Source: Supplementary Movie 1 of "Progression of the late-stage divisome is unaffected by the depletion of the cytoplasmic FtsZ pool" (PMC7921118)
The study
The authors use the antibiotic ADEP to study bacterial cell division in the rod-shaped bacterium Bacillus subtilis. ADEP activates the protease core ClpP, which then degrades FtsZ, the protein that assembles into a ring at the division site. Earlier work indicated that ADEP mainly removes free FtsZ from the cytoplasm. Here they ask what this means for FtsZ rings at different stages.

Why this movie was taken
It follows exponentially growing cells of strain 2020, which makes GFP-tagged FtsZ from an extra, xylose-induced gene copy, on agarose containing 0.25 µg/ml ADEP2. There is no untreated panel. Single panel: phase contrast (cell bodies dark) overlaid with GFP-FtsZ fluorescence (green). Imaging began about 15–20 min after ADEP was added. The printed clock runs from 0 to 95 min over 20 frames, so about 5 min apart if evenly spaced. Scale bar 5 µm. Open and filled white arrows were added by the authors to mark sites they followed.

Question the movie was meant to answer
What happens over time to each FtsZ ring, and to the cell at that site, during ADEP treatment?

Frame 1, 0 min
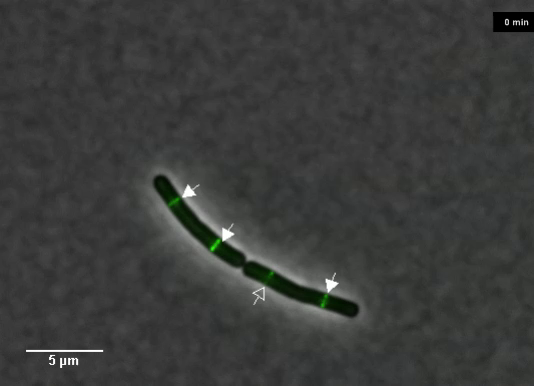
Bacillus subtilis divides by polymerising the tubulin-like GTPase FtsZ into a ring under the membrane at midcell. From other work, treadmilling FtsZ filaments constantly exchange subunits with the cytoplasmic pool, and the ring recruits the enzymes that build the septum, the cross-wall between daughters. ADEP opens the ClpP protease core so that it degrades FtsZ without its usual Clp-ATPase partners. Because free FtsZ is the main target, the experiment asks whether a ring starved of new subunits collapses, or whether some rings are far enough along to finish a septum.

After 15–20 min of ADEP, these cells still hold assembled rings: GFP-FtsZ forms four sharp bands across two rods joined end to end at a deep cleft between rounded poles. Each rod, a little over 8 µm long, carries bands near its quarter positions, so each is probably two sister cells already split by a septum that phase contrast does not resolve, with each band at a sister's midcell. The rings differ in GFP-FtsZ content: the one next to the cleft in one rod is brightest, its open-arrow counterpart across the cleft the faintest. These differences may reflect maturity, or ADEP loss already under way. The envelope shows no clear constriction at any ring.

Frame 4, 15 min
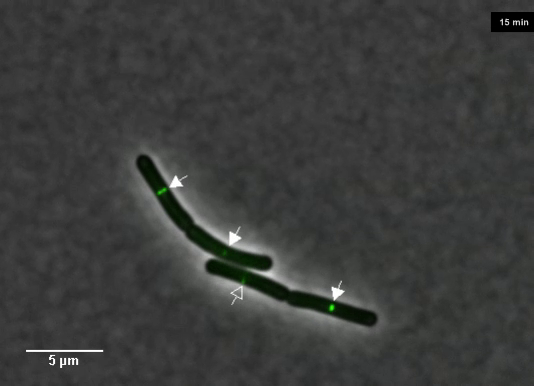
The filled-arrow rings are constricting under ADEP, while the open-arrow ring is coming apart. The brightest ring narrows from a band across the cell to a central dot by 10 min, losing about half its label, and only a faint spot remains at 15 min. The far ring in the other rod follows about 5 min behind, after first gaining roughly a quarter more label. The outermost ring has only shortened slightly; its peak is brighter but its total label is about unchanged, so it is mainly concentrating. This is what rings riding the inner edge of an ingrowing septum should do. The side walls stay straight, probably because the cross-wall grows inward before it splits, so septum completion is still an inference.

The open-arrow ring instead fades at nearly full width, leaving a faint remnant near one side. Bleaching alone cannot explain this, since another ring gains label over the same minutes. Probably it was too immature to survive loss of free FtsZ.

Growth continues: each rod lengthens from just over 8 to nearly 12 µm, and the two slide past each other. New mid-rod notches support the earlier inference that each rod was two sisters.

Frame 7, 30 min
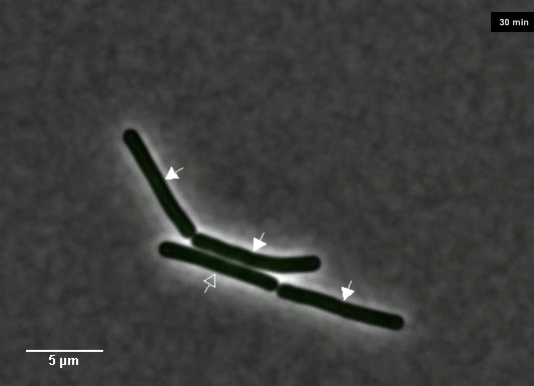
The last filled-arrow ring completes the sequence its two counterparts went through earlier: the outermost ring, still a band at 15 min, closes to a bright central dot by 20 min and is gone by 25 min. Its closure, more than half an hour into ADEP treatment, suggests that a committed ring can finish on the FtsZ it already holds, or on septal enzymes already in place, even if the free pool is being destroyed. The movie does not show that destruction: the diffuse label in the cells fades by only about a quarter, less than growth alone would dilute it. If GFP sits on FtsZ's N terminus, as the name implies, other work suggests it shields the fusion from complete degradation (PMC7327170), so the label may outlast untagged FtsZ. The open-arrow remnant vanishes without ever forming a central dot.

No cell assembles a new ring by 30 min. Untreated cells would normally reuse FtsZ released from a finished ring at the next division sites; here too little functional FtsZ probably remains.

Growth and separation continue: each sister lengthens from about 6 to 8 µm, and the old mid-rod septa split into clefts with rounded poles. Septum splitting therefore still works. Filled- and open-arrow sites still look nearly alike in phase contrast, so only later splitting can show which ones made a cross-wall.

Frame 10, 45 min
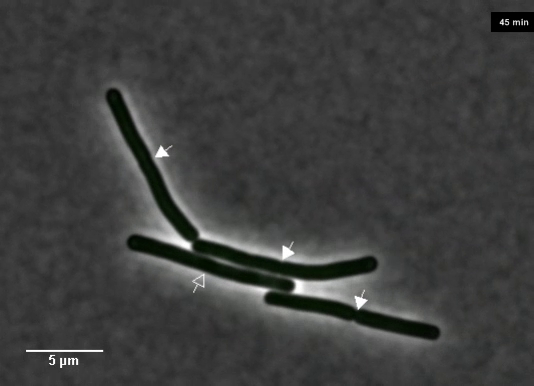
One of the treated rings now proves to have built a real cross-wall: its cell begins to split in two. At the filled-arrow site in the end cell of the lower pair, where GFP-FtsZ closed to a dot around 15 min, a shallow notch appears by 35 min, narrowing the cell by about a tenth, and deepens into a cleft between rounding poles by 45 min. This strongly supports the earlier inference that the ring completed a septum. From other work, autolysins cut the peptidoglycan between daughters well after FtsZ has left, which fits the roughly 20 min lag.

The other two filled-arrow sites remain smooth, although one ring closed earlier, so wall splitting does not simply follow the order of ring closure. The open-arrow site is also smooth, as expected if no septum formed, but not yet distinguishable from delayed splitting.

Undivided cells elongate from about 8 to 11–12 µm without assembling a new ring, so growth has come apart from division initiation. The lower sisters detach abruptly between 40 and 45 min and slide past each other, probably pushed by elongation.

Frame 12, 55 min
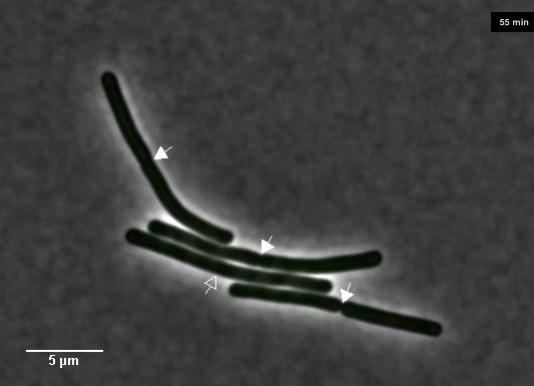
Both remaining filled-arrow sites now probably begin to split. By 55 min the middle filament has a slight notch, some 35–45 min after its ring closed, and the upper filament a similarly shallow waist at its filled arrow, some 35 min after its ring closed to a dot. Each narrows the cell by only about a tenth, as the first site did when it began. At the first site the cleft has become a clear gap between two rounded poles, so autolysins have probably cut most of that septal wall. The open-arrow cell, of similar age, stays smooth at its marked site, which adds weight to the idea that its ring dissolved before making a cross-wall.

Growth continues almost unchecked. The open-arrow cell lengthens from about 11 to 14 µm and its uncut neighbours reach 14–15.5 µm, so cell-wall synthesis along the sides does not depend on FtsZ supply. No cell assembles a ring; paler patches where cells lie side by side are probably phase halo. The upper sisters also lose end-to-end contact between 45 and 50 min and slide alongside each other, probably as elongation pushes their separated poles past one another.

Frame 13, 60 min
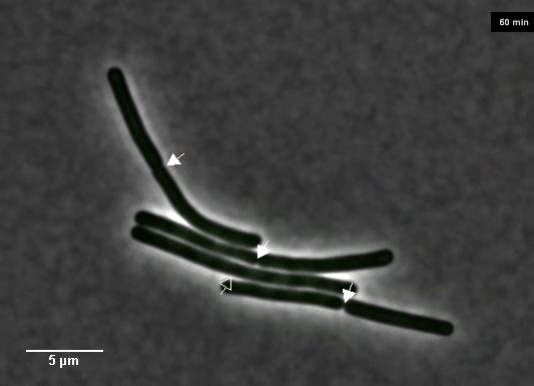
The two later filled-arrow sites deepen, so all three rings that closed to a dot appear to have left a cross-wall behind. In the upper filament, the shallow waist of 55 min becomes a plainer notch on both sides, with the two halves slightly offset. This is probably autolysins cutting the outer rim of the septum, some 35–40 min after this ring, the last to close, disappeared. The middle filament's notch is now clearer on its lower side too, supporting the earlier reading. The first pair of daughters stays cleanly separated.

The open-arrow cell remains smooth around its marked site, although it lengthens from about 14 to 15 µm. Delayed splitting is now a weaker explanation; its ring probably dissolved without building a septum.

The middle filament reaches about 17 µm, and still no cell assembles an FtsZ ring. Existing septa can therefore be cut while new division remains blocked.

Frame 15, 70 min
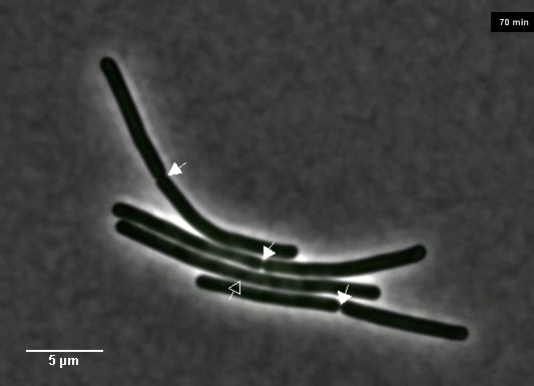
Autolysins are probably cutting deeper into the septa at the two later filled-arrow sites. In the middle filament, the notches on opposite sides now nearly meet in a pale line across the cell, so its two halves look like separate daughters just beginning to part. The upper filament's notch also sharpens but stays shallower. This makes it more likely that all three rings that closed to a dot left a real septum. Cutting is gradual at both sites and advances with no FtsZ ring present.

The open-arrow cell lengthens from about 15 to 18 µm with no notch at its marked site. It is now longer than the first filament was when it split, so reaching a certain length is not what triggers separation; a finished cross-wall probably is.

All cells grow by roughly 20% in 10 min, including the first pair of daughters, now about 8.5 and 9.5 µm long. None has assembled a new ring, so ADEP still appears to block new division without stopping elongation.

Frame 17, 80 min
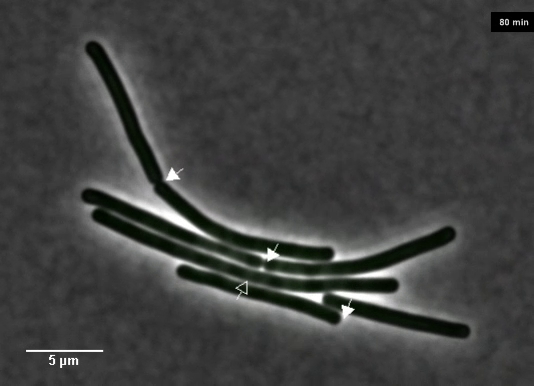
The daughters from the first filled-arrow site are now physically independent. Their poles, end to end at 70 min, shift sideways by 75 min and slide past each other to overlap by about 1.5 µm at 80 min. Elongation probably drives this, pushing the rounded poles together once little or no septal wall holds them.

The two later sites approach the same outcome. In the upper filament, the shallow notch becomes a deep cleft between offset poles that still touch, while the middle filament's halves now face each other across a clearer gap. Autolysins have probably cut most of both septa, which strengthens the case that all three rings that closed to a dot built complete cross-walls.

The open-arrow cell lengthens from about 18 to 21 µm with no cleft at its marked site, so its ring most likely left no usable septum. Its elongation, about 15% in these 10 min, is slightly slower than before but still brisk, yet no cell assembles a new ring, as expected if free FtsZ remains depleted.

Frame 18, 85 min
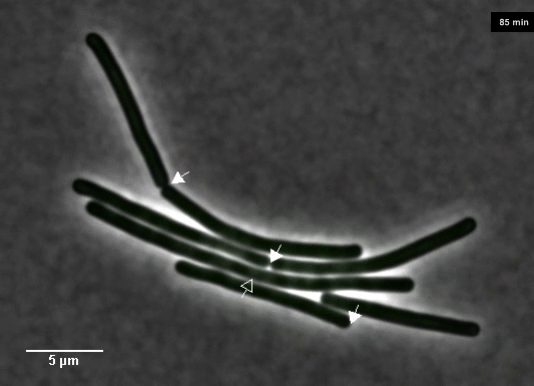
Elongation keeps prying apart cells whose septa have already been cut, and no new division begins. The first pair of daughters slide further past each other, their overlap growing from about 1.5 to just over 2 µm, as expected for cells no longer joined by wall.

At the other two filled-arrow sites the rounded poles remain apposed. Those in the upper filament are clearly offset and meet at an angle, but still touch. A small remnant of septal wall could hold them, or the poles may simply be resting against each other; phase contrast cannot tell. The middle filament's gap changes little, perhaps because its neighbours confine it on both sides.

The open-arrow cell extends from about 21 to 22 µm and stays continuous through its marked site. Lengthening by about 7% in 5 min shows that its growth machinery is still robust. No cell forms a GFP-FtsZ ring, so the block lies in division, probably because free FtsZ stays too scarce to assemble one.

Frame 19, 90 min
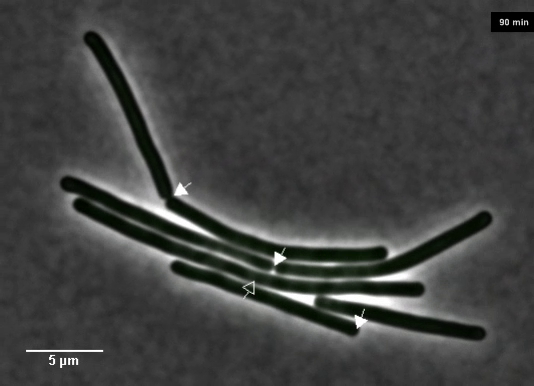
The separated and unseparated cells alike keep growing along their length, and this growth now mostly rearranges them. Each daughter from the first filled-arrow site lengthens by about 8–10%, and their overlap extends from just over 2 to about 3.3 µm, so nothing ties the old division poles together.

The other two filled-arrow sites barely change. The rounded poles in the upper filament stay offset and touching while their shared contact point is displaced toward the neighbouring filament, and the middle filament keeps its narrow gap. Growth therefore has not yet forced these daughters past each other; residual wall, or simply friction and crowding, could hold them.

The open-arrow cell reaches about 24 µm, roughly double its length at 45 min, without a cleft at its marked site. A full doubling in length with no GFP-FtsZ ring means growth alone does not restore division. Probably ClpP still removes new untagged FtsZ before it can assemble. The GFP fusion may not be destroyed outright: in other work, GFP on the N terminus limited ADEP-ClpP to clipping the C-terminal tail (PMC7327170), which FtsZ needs to bind its division partners.

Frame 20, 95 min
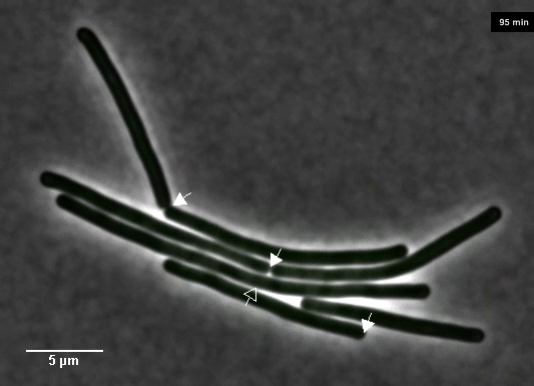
The cells end the movie still growing but unable to start a new division. The first pair of daughters slide further along each other, their overlap increasing from about 3.3 to 4.5 µm, and the lower daughter bows slightly, probably from friction with its neighbours. At the other two filled-arrow sites the daughters remain distinct but closely apposed: the upper filament's offset poles still touch and the middle filament keeps its narrow gap, so complete detachment there remains unproven.

The open-arrow cell reaches about 25 µm, still continuous through its marked site. Its ring has left no visible septum some 80 min after coming apart, making delayed splitting unlikely.

No cell shows a GFP-FtsZ ring, including daughters of completed divisions, so finishing one division does not restore the next. Across these four rings, fate probably depended on maturity when free FtsZ ran short: committed rings finished, while the faintest dissolved. Without an untreated panel, the movie alone cannot attribute this to ADEP.

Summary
*B. subtilis* divides by using an FtsZ ring to direct septum building; autolysins later split the septum into two poles. ADEP-activated ClpP degrades FtsZ, mainly the free pool according to earlier work. At 0 min four GFP-FtsZ rings are present. Three close to a central dot at about 10, 15 and 20 min, and the last is gone by 25 min. The faintest ring fades at nearly full width by 15 min, and its remnant vanishes by 30 min.

Cell separation follows much later, without visible FtsZ. A notch appears at one closed-ring site by 35 min and at the other two by about 55 min, and all become clefts between rounded poles. The first daughters slide past each other from 75–80 min, while the other two pairs still touch or lie closely apposed at 95 min. The fourth cell stays undivided and grows to about 25 µm. No cell assembles a new ring, so elongation and septum splitting continue while division initiation stops.

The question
The movie answers clearly for these four rings, but only partly for ADEP's effect in general. Three rings constrict to a dot (0–25 min), and each site later becomes a boundary between daughters (35–95 min). One ring disintegrates without closing (0–30 min), and its cell never divides there (45–95 min). Two companion ADEP movies repeat both fates. This fits a commitment point: mature rings probably finish with the FtsZ they hold, or with septal enzymes already recruited, while an early ring needs the free pool. Independent work agrees: blocking FtsZ treadmilling or assembly stops early *B. subtilis* rings but rarely those already constricting (PMC8079713). Maturity is inferred from intensity and outcome, and only one ring failed here. Septal wall and untagged FtsZ are not measured. Diffuse label thins no faster than growth would dilute it, and an N-terminal GFP may protect the fusion from full degradation (PMC7327170), so the label is a poor gauge of the free pool. Without an untreated panel the movie alone cannot assign the block to ADEP.

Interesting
1. Splitting order does not follow closure order. The middle filament's ring closed first, yet its site notched some 15–20 min after the first split. Autolysin levels or confinement by neighbours may differ. Confidence: moderate, with three sites. Test: label wall with fluorescent D-amino acids, report *lytF* expression, and compare isolated with crowded cells.

2. The second ring to close gained about a quarter more label before constricting, although free FtsZ was probably falling; the outermost ring's peak rose but its total stayed about level. In untreated cells, rings also gain intensity before constricting (PMC8079713), so some rings may still capture subunits while others only concentrate. Confidence: low, because focus and display scaling could contribute. Test: integrate ring intensity in raw data, and track photoconverted FtsZ with and without ADEP.

3. The undivided cell slightly more than doubled in length between 45 and 90 min (about 11 to 24 µm) without division. Relative growth eased from roughly 35% per 15 min early to about 25% late. Side-wall synthesis therefore largely tolerates this dose, and chromosomes may keep replicating and segregating; the slowing could reflect ADEP or local conditions. Confidence: high for growth, speculative for DNA. Test: compare growth rates with untreated and FtsZ-depleted cells, and image nucleoids.

